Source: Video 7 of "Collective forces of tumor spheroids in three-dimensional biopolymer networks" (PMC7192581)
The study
The authors develop a method to measure the forces that tumor spheroids, and patient-derived tumor tissue pieces (tumoroids), exert on a surrounding 3D collagen gel, from brightfield time-lapse images and a nonlinear material model of collagen.

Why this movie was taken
The force method assumes a spherical sample, and this is a non-spherical one. It is a human Luminal B breast cancer tumoroid in 1.2 mg/ml collagen with 4 µm silica marker beads (the caption heading says triple-negative spheroid, but its text says Luminal B tumoroid). Left: brightfield, 4x objective, clock in h:mm:ss, scale bar 200 µm. Right: calculated map of local collagen stiffness in the radial direction, derived from tracked matrix displacements and the model, not measured directly; linear colour scale from black (300 Pa or less) to yellow (600 Pa or more). Unstrained gel is 316 Pa. The white area is unlabelled but matches the tumoroid's position. One image per 10 min, about 24 h.

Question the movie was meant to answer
Does the local stiffness of the collagen around a non-spherical tumoroid change over time, and if so, where and by how much?

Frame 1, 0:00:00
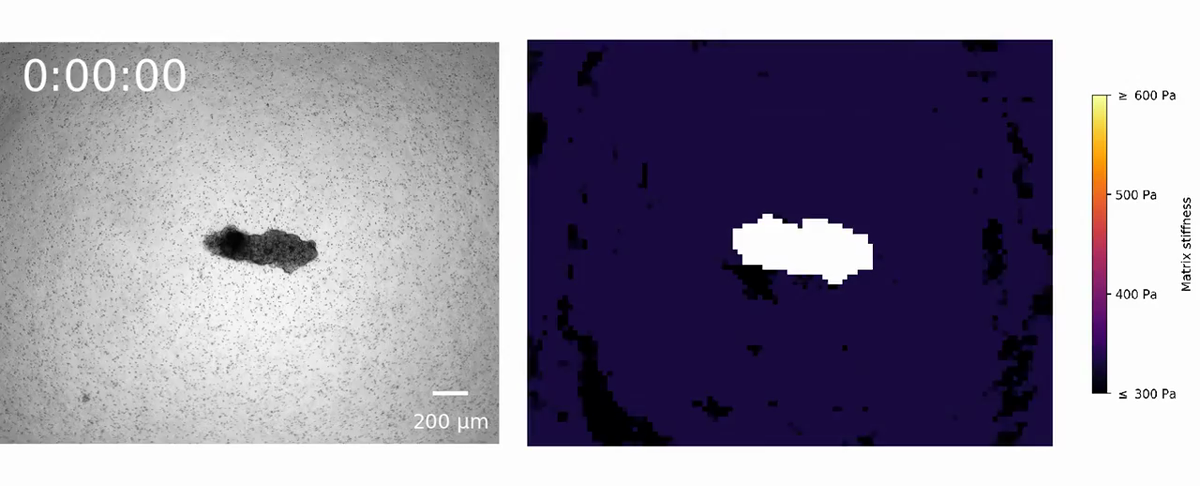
The tumoroid is a piece of a patient's Luminal B breast tumor, many cells held together as one tissue, embedded in a network of collagen I fibers. In such tissue, actomyosin contraction is passed through integrin adhesions to the surrounding fibers, so the cells can pull the matrix inward together; whether stromal cells such as fibroblasts contribute here cannot be told from brightfield. Collagen responds nonlinearly: fibers stretched along the direction of pull straighten, align and stiffen, while fibers under compression buckle and soften (PMC12973349). The silica beads move with the gel, and their displacements feed the model that calculates radial stiffness. The experiment asks whether this tissue's pull stiffens its surroundings, and whether its elongated form makes that stiffening uneven.

At the start, the tumoroid is a compact, lobed body about 670 µm long and 210 µm wide, with one end much denser, and no invading strands are resolved at its edge. The collagen is essentially unstrained: the map reads an almost uniform 330 Pa, close to the stated 316 Pa baseline, with no stiffened zone. The tissue area left out of the map extends about 60 µm beyond the visible tissue, so gel touching the cells is not reported. Scattered patches at or below 300 Pa, including one along the tumoroid's flank, would mean slight compression in the model, but with so little displacement yet they are probably tracking noise.

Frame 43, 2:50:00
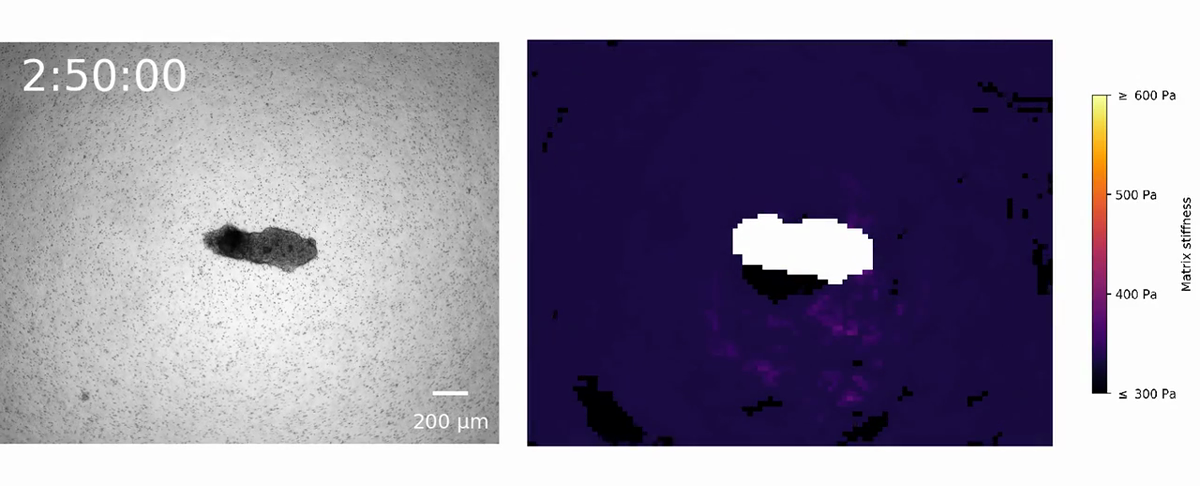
The tumoroid has begun to pull hard enough to stiffen its collagen, though only weakly and, on the map, mainly on one side. The beads show the pull sooner: within about 50 min, gel beside both long flanks has moved some 4 µm toward the tissue once a shared drift of the gel is set aside, and by 2:50 about 8 µm. Little rises above baseline in the first hour, probably because such small strains do not yet stretch the fibers enough to stiffen them. From about 1:00–1:20, patches appear beyond one long flank, toward the thinner end, and strengthen steadily to roughly 345–375 Pa by 2:50. They reach about 500–600 µm from the tissue, and a fainter rise touches the shoulders of the thinner end. The opposite flank stays at baseline on the map although its beads move inward about as far, so the one-sidedness probably reflects which fibers are taut, or tracked well, more than a one-sided pull.

The softened zone against the flank that stiffens spread within the first hour and persisted, so my earlier reading of it as noise now looks doubtful. Fibers there may be buckling, or tracking may fail beside the tissue; a similar patch on the opposite flank came and went by 1:20. The tumoroid's outline is smoother and very slightly wider, with no resolved invasion.

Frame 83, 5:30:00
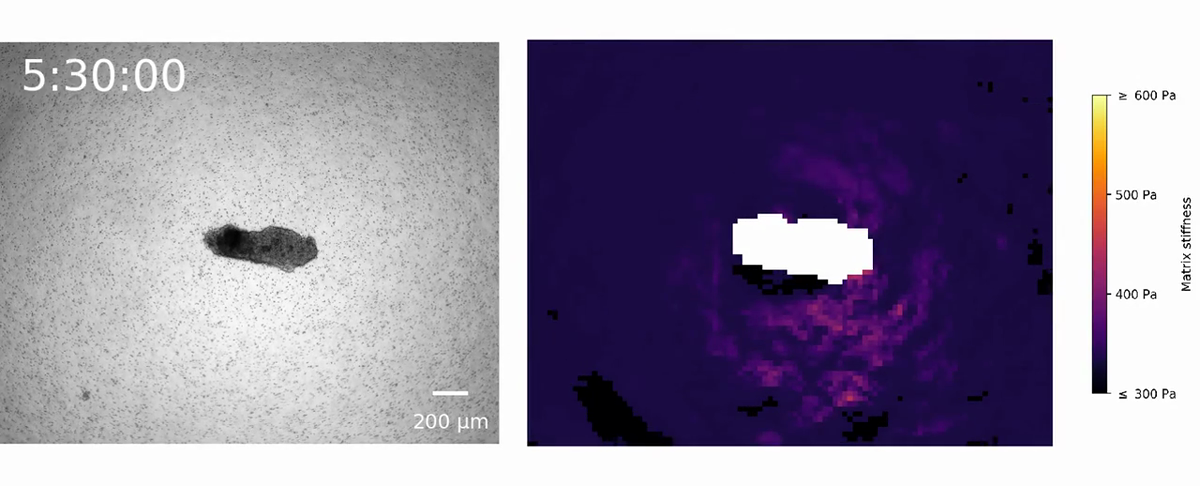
The tumoroid keeps increasing its pull, and its collagen stiffens further while the tissue itself does not shrink; its outline is about 8% larger than at the start, mostly through widening. The gain is gradual rather than a sudden contraction. On the flank that responded first, separate patches merge into a broad fan reaching about 500 µm out, mostly 360–410 Pa with spots near 420 Pa. From about 4:10 the rise also meets the tissue at the thinner end's shoulder, where strong adhesions or the surface's curvature may concentrate stress. Fibers are probably being straightened and recruited into tension, which would let modest contraction reach far into the gel.

The opposite flank now shows on the map too: a weak arc, about 340–370 Pa, emerges around 4:10–4:40. Beads there have moved inward about 11 µm against 13 µm on the first flank, so the pull differs less than the stiffness. Collagen off the denser end stays near baseline.

The softened zone beside the tissue thins as its outer rim returns to baseline. That weakens my buckling explanation, since rising pull should maintain compression there; early settling or poor tracking fits at least as well. No invading strands are resolved.

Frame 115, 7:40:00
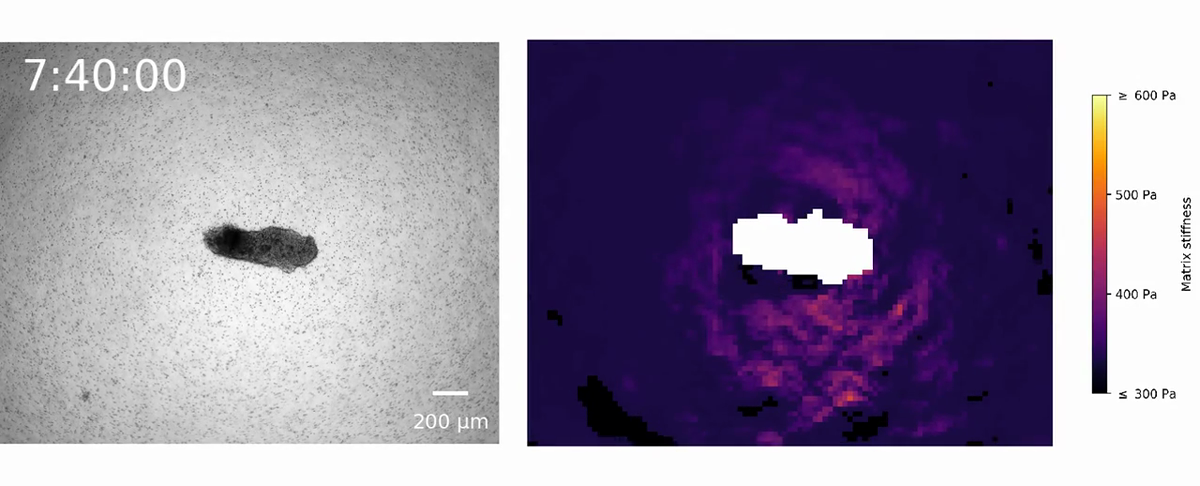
The tumoroid is still raising its tension slowly, and the strained collagen now nearly encircles it, though it remains lopsided. On the flank that responded first, the fan widens and intensifies to about 370–420 Pa, with spots near 430–450 Pa, as fibers already under load are probably stretched further and others join. The opposite flank gains clearly too: its arc reaches roughly 360–390 Pa, broadens outward and spreads toward the denser end. A faint rise also appears off that end, where collagen had stayed near baseline, so more of the surface has probably strained its fibers enough to stiffen them.

Beside the opposite flank, a strip of collagen stays near baseline inside the arc. Contraction along the tissue's long axis could leave little radial stretch there, but poor tracking near the tissue could do the same.

The softened zone on the first flank shrinks to fragments, mostly after 6:50, which further weakens sustained buckling as its cause. The tumoroid keeps broadening slightly rather than shrinking. One or two hair-thin processes may be starting from the thinner end's shoulder, but no invading cell is resolved.

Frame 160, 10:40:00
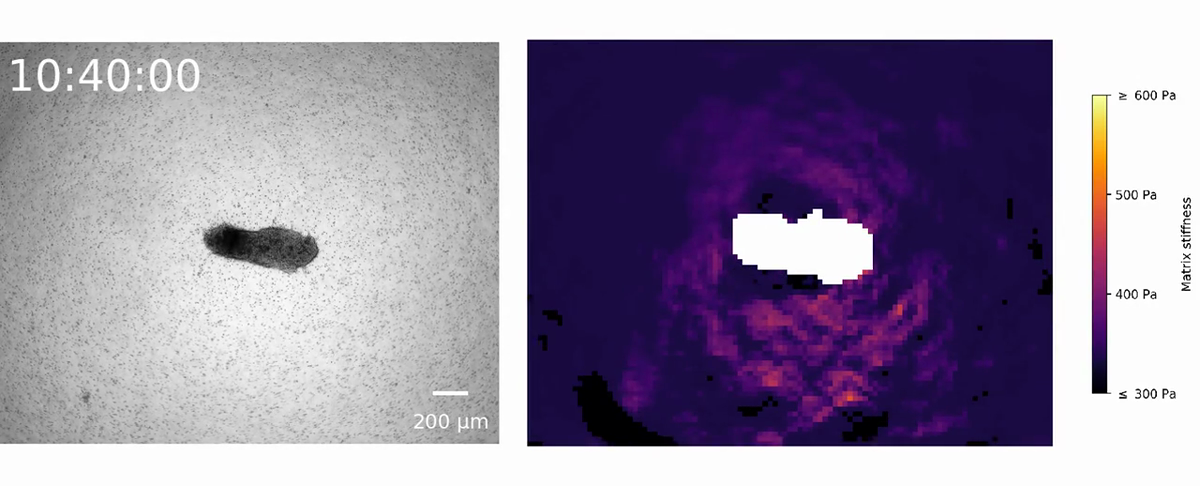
The tumoroid now mainly spreads its pull around its circumference, while stiffening on the first flank slows, and cells begin to reach out of its surface. The fan there is near 370–430 Pa, with hot spots about 440–460 Pa, so contraction may be approaching balance with the resistance of the stiffened fibers. The clearest gain is around the denser end, where collagen rises to about 350–380 Pa and the opposite flank's arc extends round to meet it. Cells there were probably slower to build adhesions or tension, or only now have strained their fibers enough to stiffen them.

Fine, pointed processes a few tens of micrometres long have grown from both shoulders of the thinner end by about 9:30–10:40, and the denser end's shoulder on the opposite flank turns spiky. They persist and lengthen between frames, unlike passive beads, so they are probably cell protrusions gripping fibers ahead of the tissue.

From about 8:40 a weak streak, roughly 340–370 Pa, also grows some 800–900 µm from the denser end, near a small dark object and a distant softened zone. The object changes shape by itself, so it is probably a small cluster of living cells that may pull or anchor fibers locally. The near-baseline strip along the opposite flank persists.

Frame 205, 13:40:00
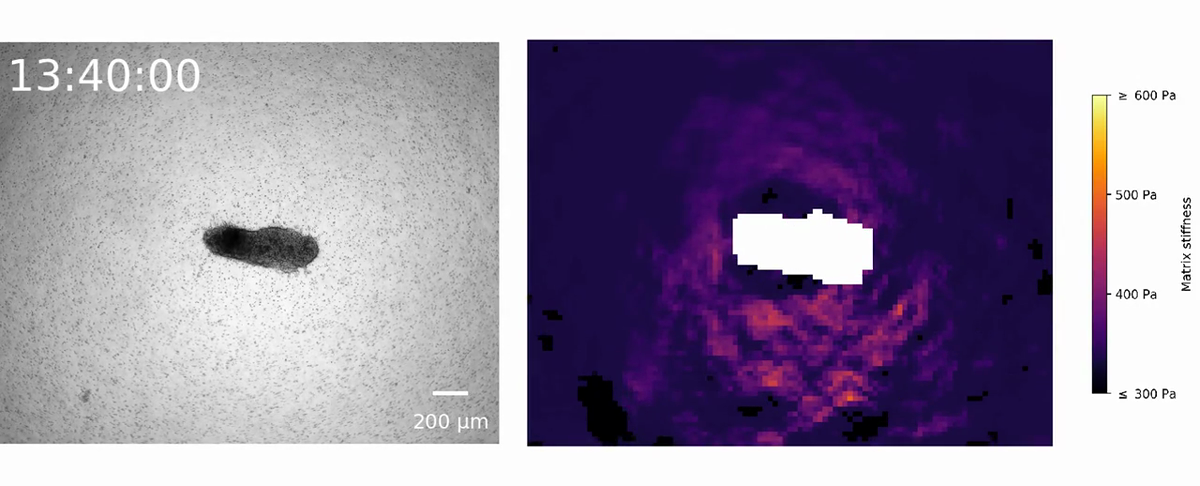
The tumoroid keeps its collagen under tension and still adds a little to it, while its surface cells push further into the gel. Processes at the thinner end's shoulders lengthen to about 40 µm and fork, and others appear along the opposite flank and the denser end's shoulder, some tipped by small rounded bodies. This is early invasion, by cells whose type brightfield cannot tell.

The first flank's levelling off is a slow approach to balance rather than a full stop. The fan keeps its shape, but its patches nearer the tissue rise by about 10–20 Pa, mostly before 12:40, and the strongest spots reach roughly 450–470 Pa. Gel close to the denser end stiffens to about 370–400 Pa, while the opposite arc gains only slightly. Fibers already recruited are probably being stretched further, as the pattern strengthens with little outward spread. The emerging cells have no matching stiffening ahead of them near the thinner end.

Far from the denser end, the softened zone shrinks, mainly after about 12:10, and the neighbouring streak fades slightly. Falling strain there while the tumoroid's pull holds supports a separate local source, such as the small cluster or gel settling, though tracking error remains possible.

The tissue's main outline is smoother because its notches fill as it broadens; it does not compact.

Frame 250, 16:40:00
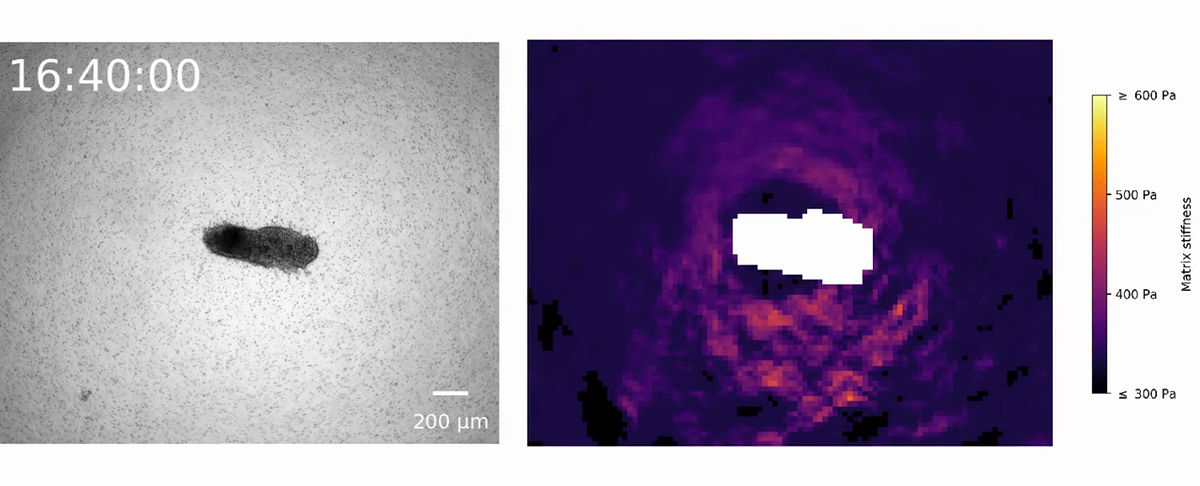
The tumoroid now mostly holds its tension rather than building it, with contraction and the resistance of the stretched collagen close to balance, even as cells leave its surface. The first flank's fan keeps the same pattern and its strongest spots stay near 460–480 Pa, so the same fibers probably carry the load throughout. Only the opposite flank still gains clearly: its inner arc rises to about 380–400 Pa, widens and becomes more continuous toward the thinner end's shoulder. Gel beside the denser end stops rising and may ease slightly.

Elongated cell bodies now stand out from the first flank near the thinner end, reaching about 60 µm into the gel, and rounded or elongated ones lie just off the opposite flank. They are larger than the beads and grew from the processes seen before, so invasion is under way on both flanks. Since the load stays nearly constant meanwhile, the first cells to leave probably add little to the collective pull.

Small softened patches enlarge or appear far from both ends, while the strained zone hardly extends outward. A steady inward pull should not compress distant gel radially, so slow gel drift or accumulating tracking error is more likely than a response to the tumoroid. The tissue's outline grows by only about 1% in this interval.

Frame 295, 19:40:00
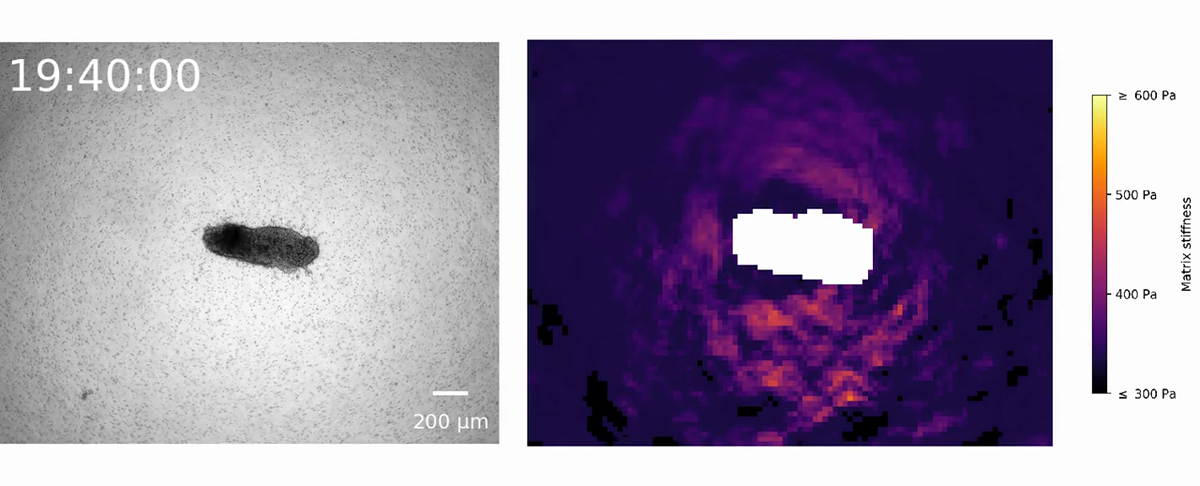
The tumoroid holds its overall pull near balance while more of its cells separate into the gel. Off the first flank near the thinner end, several rounded or elongated bodies about 15–40 µm long now lie clear of the edge, and others line the opposite flank and the denser end's shoulder; the tip of the denser end is still smooth. Such cells probably grip and pull on fibers ahead of them; in another cancer-spheroid study, invasion strongly favoured fibers pointing outward from the tissue (PMC8887745).

Stiffening resumes locally off the denser end, where a compact patch builds mainly after about 17:40 to roughly 390–410 Pa, so its earlier pause was temporary. Cells emerging at that end's shoulder could contribute, but the more numerous cells near the thinner end bring no matching rise, so renewed contraction of the tissue itself is at least as likely. The first flank's fan keeps its pattern and strength, and the opposite arc changes little. The distant softened zone off the denser end shrinks again while small ones scatter elsewhere, still favouring drift or tracking error.

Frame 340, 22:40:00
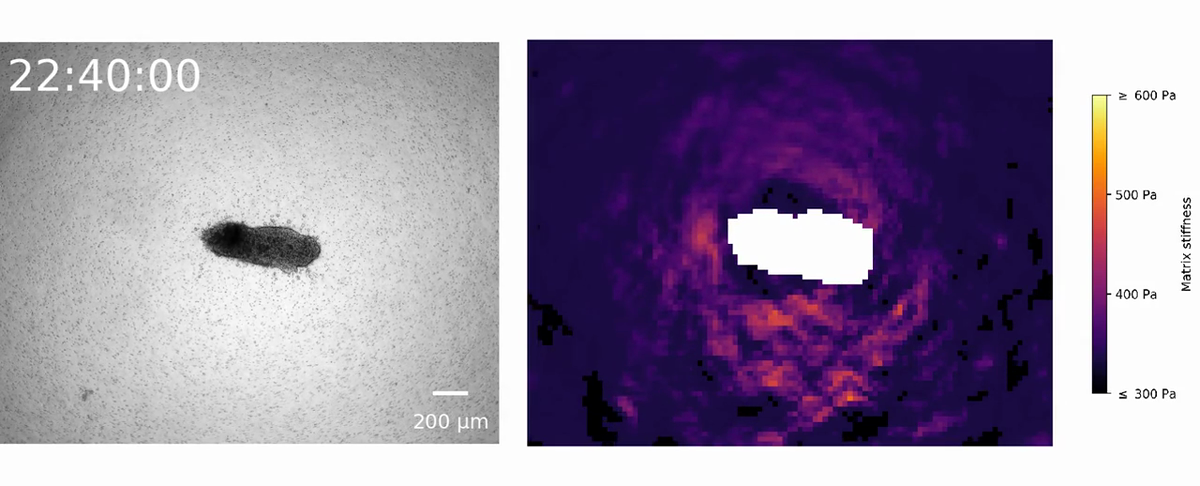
The tumoroid concentrates its new pull at the denser end while the rest of its load stays near balance. Collagen off that end keeps rising, gradually at first and most clearly after about 21:40, from roughly 390–410 to 420–450 Pa. The peak also shifts outward: it lies about 150 µm beyond the segmented edge and about 200 µm ahead of the visible tip, while gel nearer the tissue dips and then recovers. The tip itself changes over the same hours, turning pointed from about 20:30–21:00 and sending out a fine process by about 22:20, and the segmented edge advances there by one map cell, roughly 28 µm. Cells at the tip are probably moving into the gel and pulling fibers toward themselves; renewed contraction of the tissue behind them could do the same, since the patch had begun to build before the tip changed.

Cells already off the flanks stay separate, with little new stiffening around them. The first flank's fan keeps its pattern and strength, and the opposite arc holds, so this is a local gain. Small softened specks appear close to both flanks from about 20:40 and increase later. Fibers there may be buckling, but the emerging cells could also disturb bead tracking. The distant softened zones persist.

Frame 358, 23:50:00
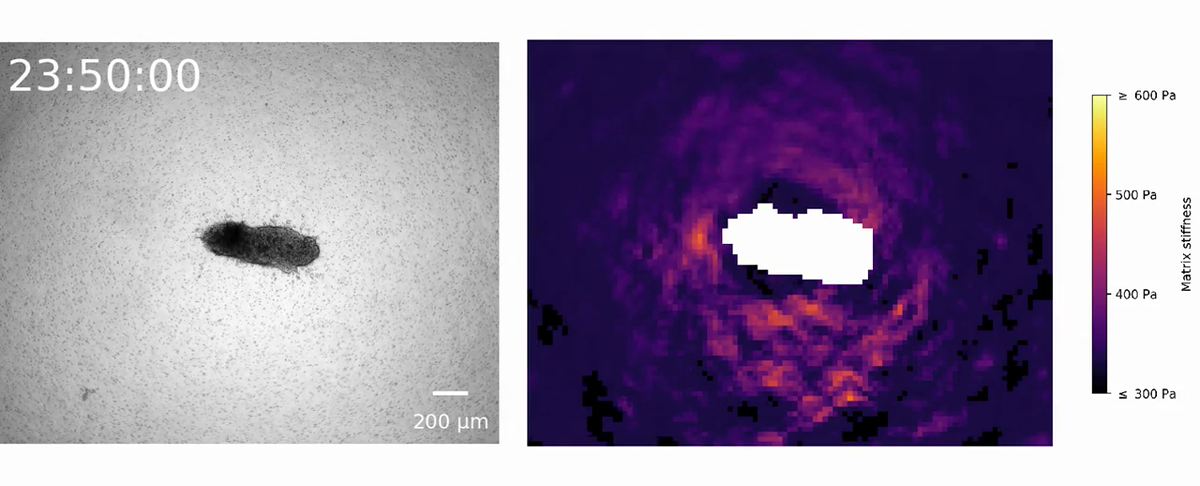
The tumoroid ends the recording still building tension at its denser end, while the rest of its load stays near balance. Collagen about 150 µm beyond the segmented edge there stiffens through the interval, its core rising from roughly 430–450 to 470–500 Pa, and it now rivals the strongest spots on the first flank. Beads off that end also move further inward, from about 14 to 16 µm since the start, so the gain is not only a feature of the map. A fine process at the tip lengthens to about 40–50 µm, and the segmented edge advances toward the patch again at about 23:00 and bulges on the opposite flank near the same end by 23:40, where rounded cells sit. Cells entering and pulling on fibers remain a likely cause, although the bulge, and the many cells off the thinner end, have no matching rise.

Softened specks multiply slightly beside both flanks near that end, so local buckling or disturbed tracking remain possible.

Over 24 h, collagen around this elongated tumoroid stiffens up to about 1.5-fold, unevenly: early and in bright patches off one flank, later and more smoothly off the other, late but compactly off the denser end, and least off the thinner tip. Meanwhile the tissue's outline grows by about a quarter rather than shrinking. Shape alone is unlikely to explain the asymmetry; uneven fibers, adhesion, contractility or invasion probably contribute.

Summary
This breast tumor tissue probably pulls on its collagen through actomyosin tension and integrin adhesions. In the material model, stretched fibers stiffen and compressed ones buckle and soften. Beads beside both long flanks move inward within the first hour, before the map rises from its baseline (stated 316 Pa, reading about 330). Stiffening appears off one flank from about 1:00–1:20 and becomes a broad fan of 360–410 Pa by 5:30. The opposite flank follows from about 4:10–4:40. By 10:40 strained gel also reaches around the denser end, and stiffening on the first flank slows. Fine processes leave the thinner end's shoulders by 9:30–10:40; cell bodies stand off both flanks by 16:40, and several are separate by 19:40. From about 13:40 to 16:40 the tissue mostly holds its tension. Gel about 150 µm beyond the segmented denser end then stiffens from roughly 390–410 to 470–500 Pa by 23:50, as that tip turns pointed. The tissue's outline grows by about 25%, mainly through widening, so it loads the matrix without shrinking.

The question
Yes: calculated radial stiffness around this non-spherical tumoroid changes over time, and unevenly. The first flank's fan reaches about 370–430 Pa with spots near 460–480 Pa, the opposite arc 380–400 Pa and the denser end's patch 470–500 Pa, up to about 1.5-fold; the thinner tip gains least. Frames 0:00, 5:30 and 13:40 show the early rise and spread; 19:40 and 23:50 show the late local gain. Bead motion supports the denser end's late gain and the weak thinner tip, but makes the two flanks nearly equal (about 1.5% radial strain each at the end). The movie answers where and when, but only partly by how much, because values come from a model, tracking looks unreliable beside the tissue, and the nearest 60 µm of gel is not mapped. The study's round triple-negative spheroid also stiffens in patches, and more strongly, so unevenness does not require an elongated shape; no force-inhibited sample is shown here.

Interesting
1. The denser end gains tension late, as its tip turns pointed and sends out a process. Invading cells may add local pull, but the patch began to build earlier, and many cells leave near the thinner end without stiffening its gel; I am moderately confident of the association, less of the cause. Labelled nuclei and actin with confocal reflection imaging of fibers would show whether cells arrive before stiffening, and blocking myosin or integrins would test their contribution.

2. The first flank has strong spots hundreds of micrometres away, out to about 600 µm, rather than at the tissue surface, and they stay in place for hours. Pre-existing fiber bundles may carry the load, but uneven tracking is possible, especially near the edge of the field. Imaging fibers before and during contraction, then relaxing cells with cytochalasin D, would separate these; confidence is low to moderate.

3. The tissue spreads while it pulls. Surface cells crawling outward, flattening of the piece or growth might widen it as the beads move inward; confidence is high for the widening, low for its cause. Labelled membranes imaged in three dimensions, with and without a block of proliferation or contraction, would tell them apart.

